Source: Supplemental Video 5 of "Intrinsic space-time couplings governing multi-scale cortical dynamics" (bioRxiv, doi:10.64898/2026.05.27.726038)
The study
The authors build a wide-field microscope that images voltage across the whole dorsal cortex of head-fixed mice through the intact skull, and study activity at rest and under drugs, sensory stimuli, optogenetics and a gene knockout.

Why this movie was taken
It is an all-optical stimulation screen. Excitatory neurons (CaMKIIα promoter) express the voltage indicator ASAP7y and the red-light-activated opsin rsChRmine. A 561 nm laser spot (about 200 µm) gives single pulses at 21 grid sites. Each small map is the dorsal cortex, apparently one map per site; all are trial averages from one representative mouse. Left block: weak stimulation (10 ms, 4 mW), scale ±3%. Right block: strong (15 ms, 20 mW), scale ±5%. Colour shows -Δf/f; ASAP7y dims on depolarisation, so positive values mean depolarisation. No colour bar is visible in the first and last frames, so which colour is positive is unconfirmed. Blue dots mark stimulation site and time; frames during the pulse are interpolated. Recorded at 133 frames/s (about 7.5 ms per frame), played at 1/10 speed. No clock or scale bar is visible in those frames.

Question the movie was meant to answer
How does cortical voltage respond over space and time to a pulse at each site, and does this depend on stimulus strength?

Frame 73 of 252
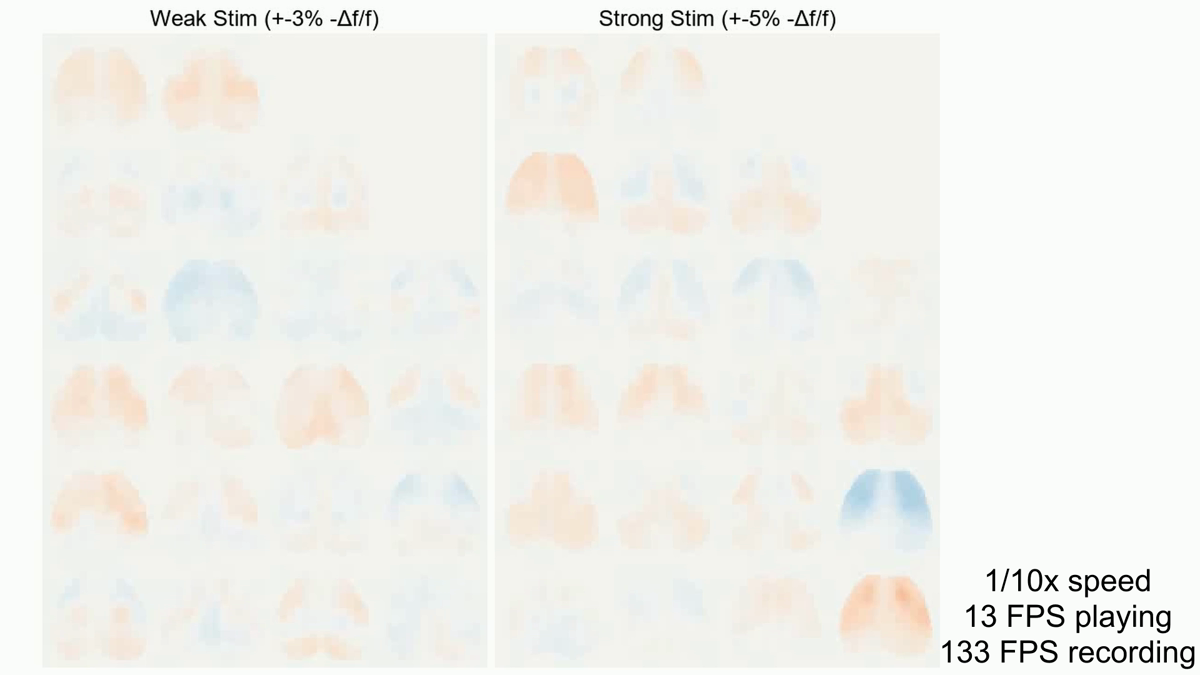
The system is the mouse dorsal cortex, a sheet running from frontal motor areas through somatosensory cortex to visual and retrosplenial areas. Its excitatory neurons drive one another through local recurrent synapses and long-range axons, including callosal fibres to the opposite hemisphere, while inhibitory interneurons limit the spread. Here the excitatory cells carry rsChRmine, a cation channel that depolarises them when lit, and ASAP7y, which reports the summed membrane voltage of many cells, including subthreshold changes. A brief pulse at each of 21 sites asks how far and how fast local excitation travels, and whether stronger drive recruits more cortex or later inhibition.

At this moment no stimulation mark is visible and no map has a focal, one-sided hotspot, so the cortex appears to be in its ongoing, unevoked state. Most maps show faint, roughly mirror-symmetric voltage deviations: some share one sign across the cortex, while others set frontolateral areas against posterior and midline ones. Callosal, thalamic and neuromodulatory inputs probably synchronise the hemispheres. Signs differ between sites, most clearly in two strong-block maps with opposite frontolateral deviations, suggesting spontaneous activity that trial averaging has not cancelled, although residual blood-flow signal could contribute. Which sign is depolarisation remains unconfirmed.

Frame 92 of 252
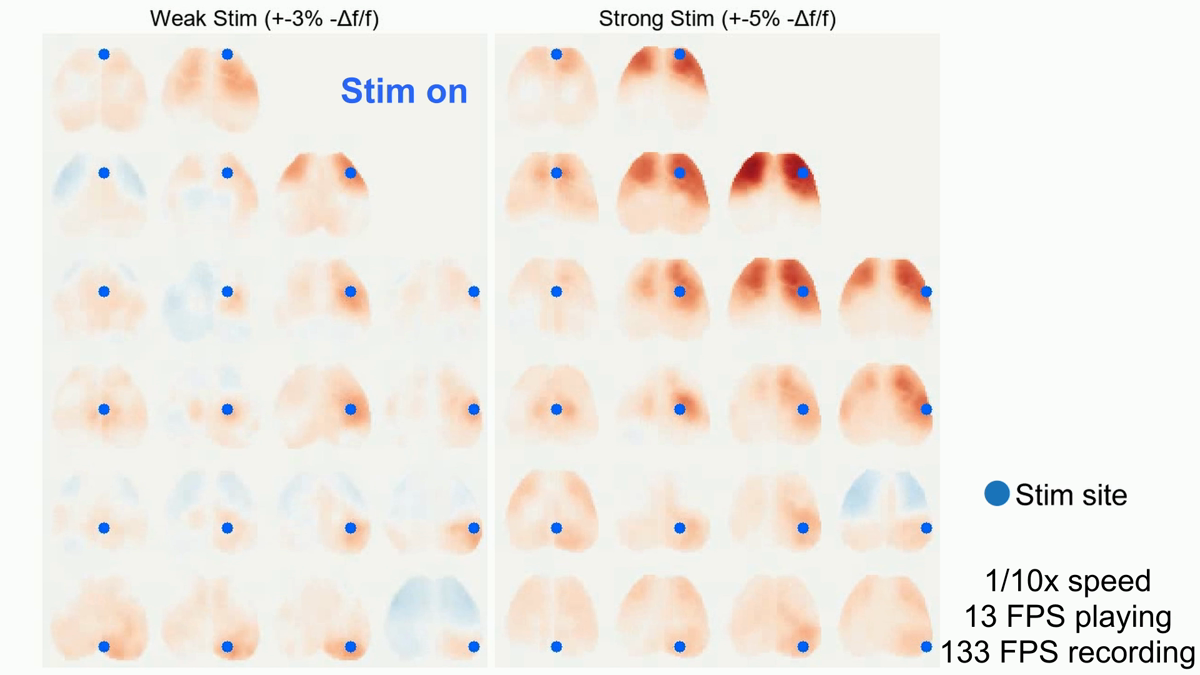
The pulse has arrived, and excitatory neurons under the spot depolarise as rsChRmine opens and lets cations in; local synapses and long-range axons probably carry the response further. Until then the cortex only drifted through slow, mostly bilateral fluctuations. One-sided responses at many lit sites now show, by the opsin's action, which sign is depolarisation.

Weak pulses mostly depolarise tissue near the site, clearest in lateral somatosensory and posterior visual cortex; weak anterolateral drive is an exception, already engaging frontal cortex on both sides. Strong pulses to frontal and anterolateral sites recruit frontal motor areas of both hemispheres, while the midline is relatively spared. That pattern argues against scattered light alone and fits callosal and cortico-cortical relay. Strong posterior and midline sites respond modestly, so recruitment depends on region as well as power. Negative frontal deviations persist in a few maps, so ongoing state still adds to the response.

While the cue is on, each map is only a blend of the cortex before and after the pulse. It shows which tissue is recruited, but not how fast the response grows, which area leads or when it crosses the midline.

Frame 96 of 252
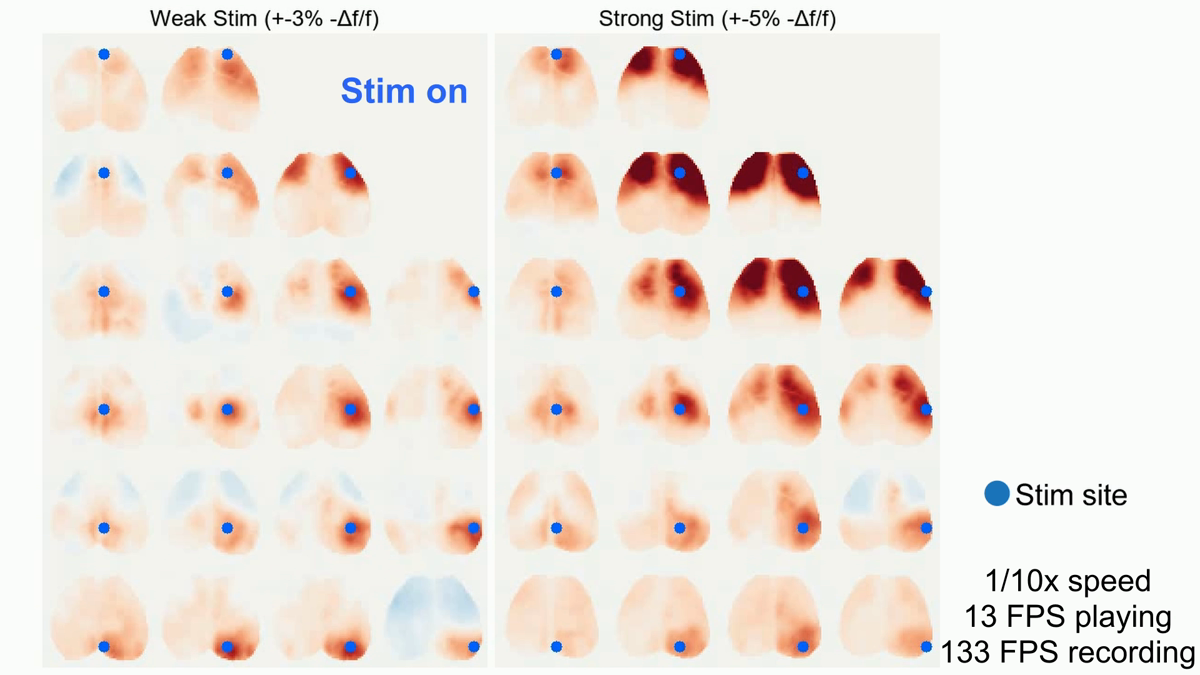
The cortex's own growth cannot be followed in this interval: every map moves by the same step from its pre-pulse towards its post-pulse pattern, so the deepening depolarisation is interpolated and is no evidence for recurrent amplification. What emerges is the map of recruited tissue. Under strong frontal and anterolateral drive, both frontal motor territories reach the limit of the scale, while posterior cortex stays only weakly depolarised. Callosal and cortico-cortical relay probably add to the opsin current, though saturation hides the size of the response and differences between hemispheres.

Somatosensory drive stays more lateralised. Strong pulses there depolarise tissue near the site and a partly separate frontal patch in the same hemisphere, with a weaker counterpart opposite, suggesting sensory-to-motor and callosal projections more than uniform spread.

Weak posterior pulses show a one-sided visual response. Their apparent advantage over strong posterior pulses partly reflects the narrower weak scale. Under the strong far-lateral posterior pulse, frontal negativity fades; under the weakest-responding posterior-lateral one, it persists, so ongoing state still shapes what the pulse leaves behind.

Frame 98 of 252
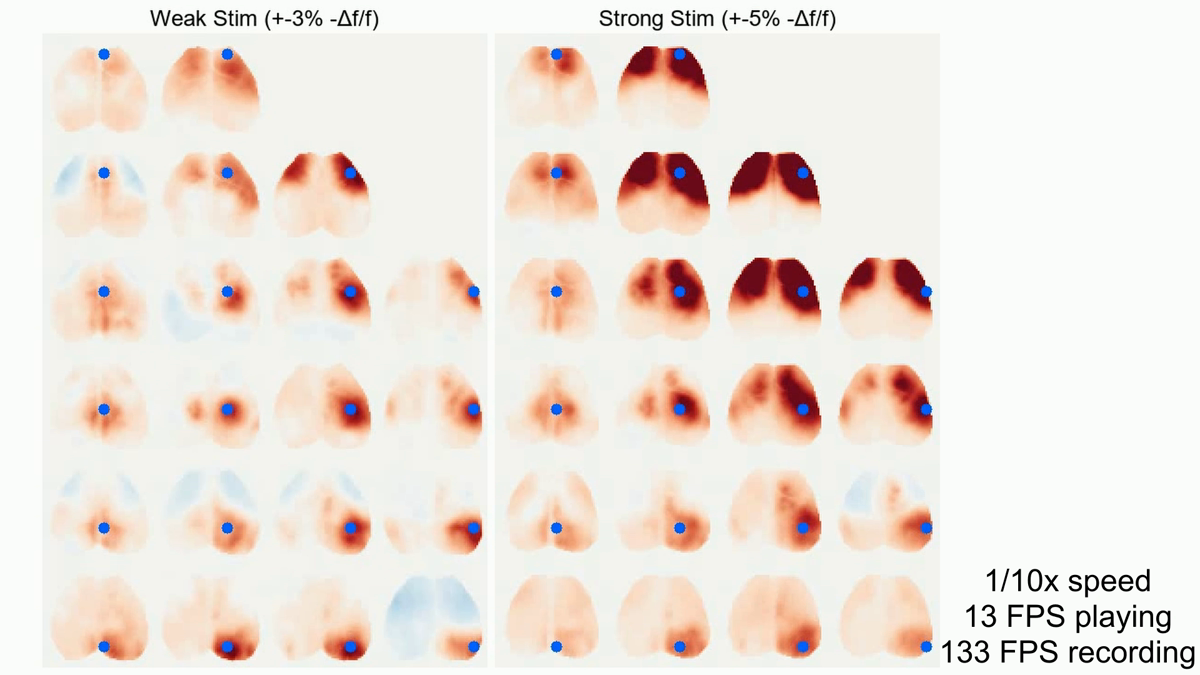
The excitatory network is strongly depolarised as the stimulation cue ends, but these maps are still blends of the cortex before and after the pulse, so neither continued growth nor the absence of early recovery can be read from them. The site marks remain, so exact light offset is uncertain. Slowly closing rsChRmine channels and recurrent synapses could both hold the voltage up.

The recruited tissue follows particular pathways. With strong somatosensory drive, the frontal patch and the tissue between it and the site are deep in the lit hemisphere, while the opposite frontal and lateral patches are weaker. This supports sensory-to-motor relay with, so far, weaker callosal recruitment. A strong posterior-lateral pulse also depolarises a small frontal patch on the lit side, although neighbouring and opposite frontal cortex stay negative, so a focal long-range input probably adds to the ongoing state there.

Weak posterior responses remain near the lit side. Strong frontal maps stay saturated, hiding any peak.

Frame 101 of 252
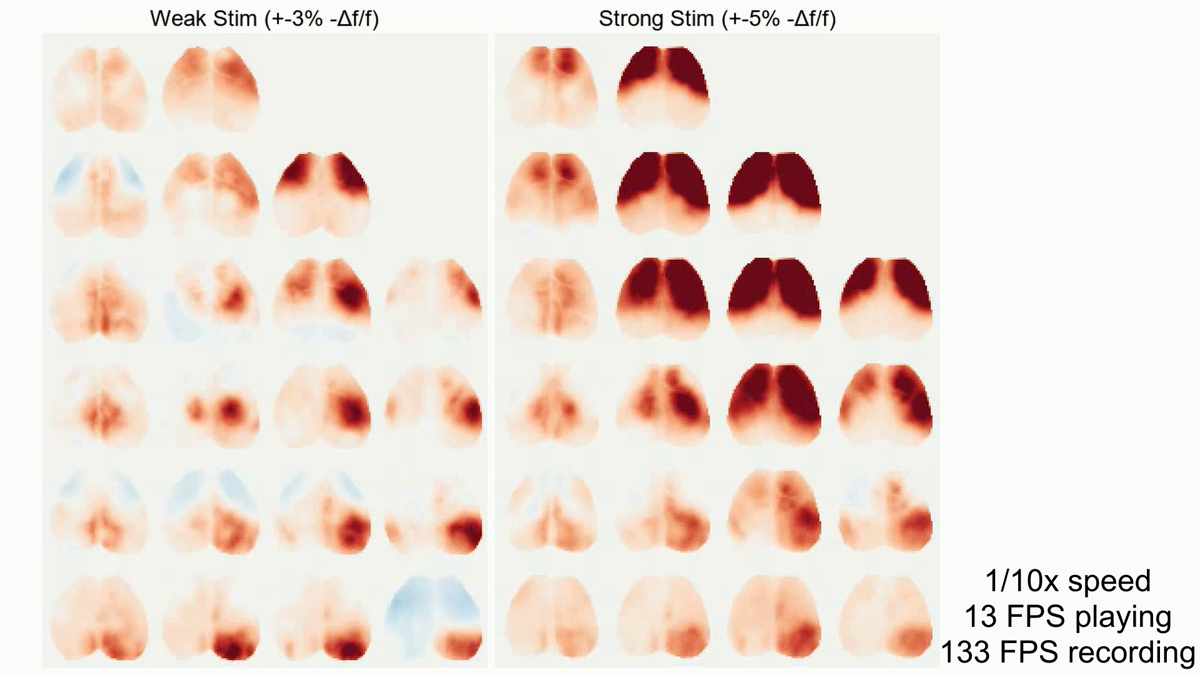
The cortical network splits into two phases in the first two maps recorded after the pulse, about 8 ms apart. Tissue at most weak sites, and at strong posterior and midline ones, already begins to fade, probably as rsChRmine closes and early inhibition arrives. Under strong frontal and somatosensory drive, depolarisation keeps growing in remote areas, so synaptic relay probably outweighs direct opsin current there. After several strong central somatosensory pulses, the lit hemisphere reached the scale limit first. The opposite frontal territory then caught up until both sides were largely saturated. This order fits callosal relay, reinforced by recurrent motor circuits, though subcortical loops could contribute. At these sites, callosal recruitment is therefore delayed more than weak. Far-lateral somatosensory drive also strengthens both frontal patches.

Strong lateral posterior sites show both phases at once: the tissue near the spot fades while frontal patches persist or grow. Weak pulses remain mostly regional, with faint mirror patches near the posterior midline and somatosensory cortex. Weak anterolateral drive, however, strongly engages both frontal areas, and the opposite side is still rising. Stimulus strength therefore changes reach in a site-dependent way.

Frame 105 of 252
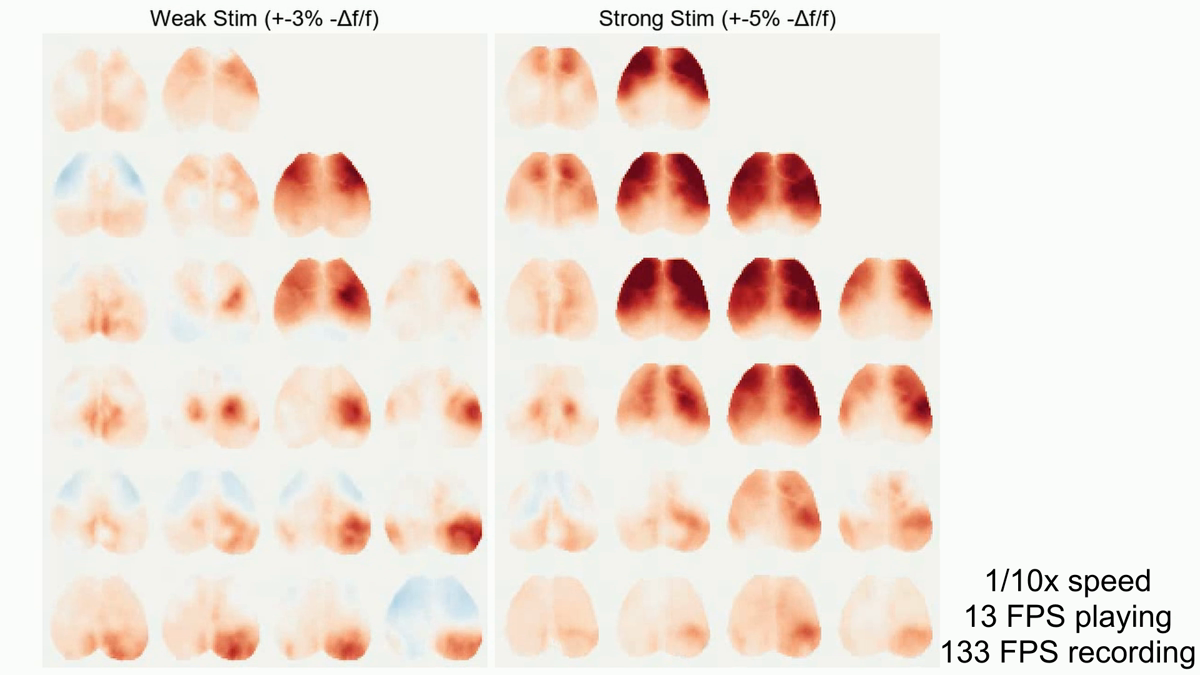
Most of the strongly driven cortex has passed its peak and is repolarising, probably as rsChRmine closes, potassium currents and inhibition build up, and recurrent synapses tire. Over about 15 ms, the strong frontal and somatosensory maps come off the scale limit. The lit hemisphere holds its voltage longer than the opposite one after central somatosensory drive, which fits a direct response outlasting a weaker callosal one.

Recovery is uneven. Weak anterolateral drive loses its sharp frontal peaks while depolarisation extends backward and toward the midline. At the neighbouring site just behind, a weak pulse increasingly depolarises the opposite hemisphere. Late recruitment therefore does not require strong stimulation; connectivity probably matters as much as power.

A weak posterior-medial pulse now leaves a near-baseline spot beside the midline, ringed by tissue that remains depolarised. Local interneurons could end the response there first, but no clear evoked hyperpolarisation is visible; the negative frontal patches predate the pulse.

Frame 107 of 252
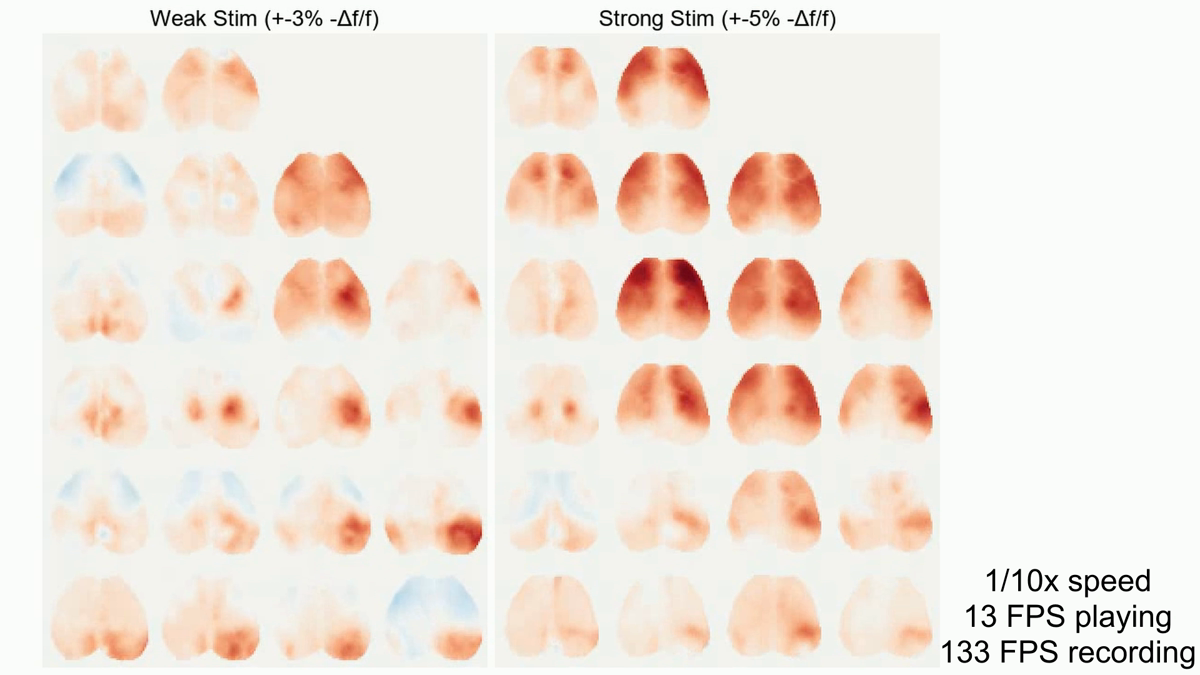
Inhibition and potassium currents are probably now outpacing recurrent excitation, because the widely recruited cortex repolarises in both hemispheres within a single recorded frame, about 8 ms. Most strong frontal and somatosensory maps fall well below the scale limit. As the broad response fades, a strong central somatosensory pulse leaves a lit-side focus with a weaker mirror patch opposite, supporting callosal relay between matching areas. One strong frontal-central site still holds both frontal territories near the limit, so recovery time depends on the site as well as power.

Local weak somatosensory and visual responses change less, so large-scale recruitment collapses faster than some regional activity. Saturation hid when the strong maps began to fall.

The near-baseline spot beside the midline after weak posterior-medial drive has now turned slightly negative, so an evoked hyperpolarisation may be starting there. Interneurons recruited by the excited neurons could produce this, as could afterhyperpolarisation. Strong drive at that site shows negativity extending backward along the midline, but ongoing activity may contribute.

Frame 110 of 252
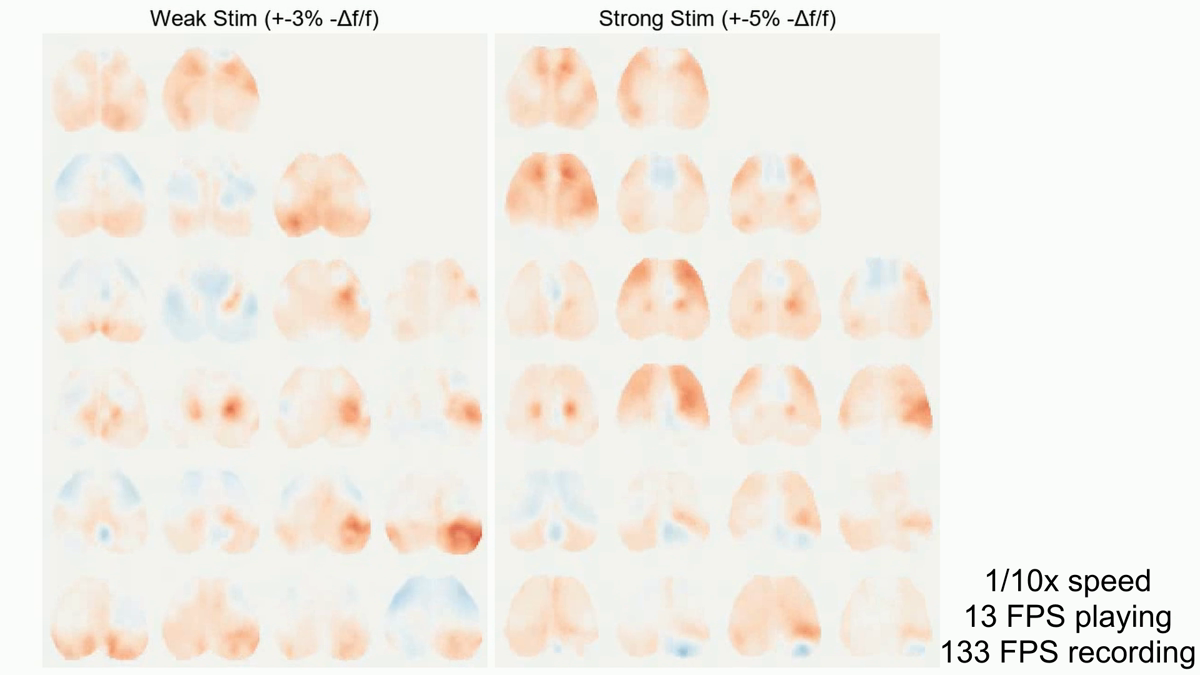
The evoked cortex is entering an undershoot, as inhibition and reduced excitatory input probably carry the voltage below baseline. Within roughly 15 ms, most broadly recruited strong maps lose most of their depolarisation, including the frontal-central site that had held out. Medial frontal cortex turns negative after several strong frontal and somatosensory pulses. This area depolarised less than its neighbours, so interneuron recruitment or withdrawal of ongoing thalamic and cortical drive fits better than afterhyperpolarisation alone; blood flow is too slow to explain the change.

Near posterior sites, the undershoot is more local. The spot beside the midline deepens after weak drive, supporting an evoked response, and strong visual pulses leave negative patches beside tissue that is still depolarised. One weak central pulse leaves a small depolarised focus within bilateral negativity, so weak drive can also trigger a widespread undershoot.

Mirror somatosensory foci outlast the broad response. A strong far-frontal medial pulse builds weak depolarisation in posterior cortex of both hemispheres as its frontal peak fades, showing late recruitment. After several frontal and anterolateral pulses, weak and strong, a small depolarised focus also stands out in posterior-lateral cortex opposite the lit side. A slow polysynaptic input could drive it, or a visual response to laser light reaching the lit-side eye.

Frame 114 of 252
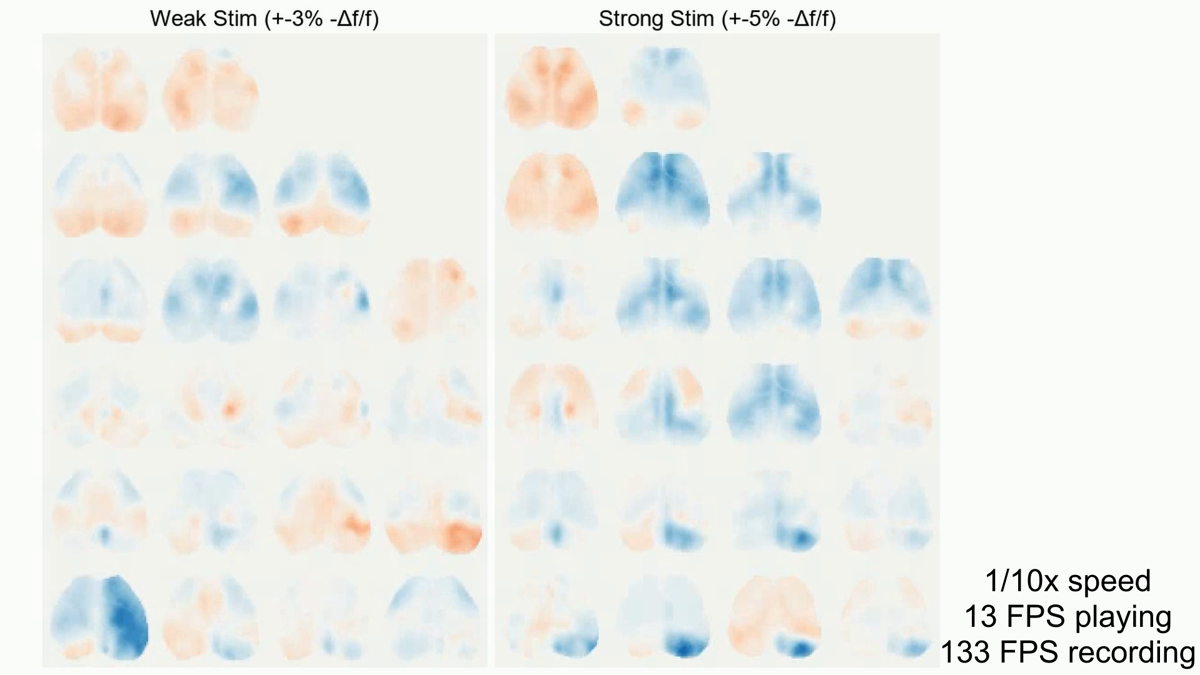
The cortex now swings from fading excitation into a broad undershoot, within about 20 ms. After many strong frontal and central somatosensory pulses, negativity deepens first along the medial frontal cortex, then reaches lateral and somatosensory areas of both hemispheres. Interneurons, slow potassium currents and loss of recurrent drive probably act together. In awake mice, electrical pulses to deep cortex likewise evoke brief excitation and then about 125 ms of silence, with a matching pause in thalamus (PMC10328504), which could explain the bilateral reach.

Strong visual pulses instead leave focal, lit-side negativity, suggesting more local inhibition. Two strong medial frontal maps stay depolarised, some mirror somatosensory foci persist, and several frontal maps keep the depolarised posterior-lateral focus opposite the lit side, so reversal timing depends on site and area.

Weak drive can also end in widespread negativity. One posterior-medial map turns sharply negative across the lit hemisphere, more weakly opposite. Strong drive at the same site remains mostly local, so a coincident state change or artefact is plausible alongside evoked inhibition.

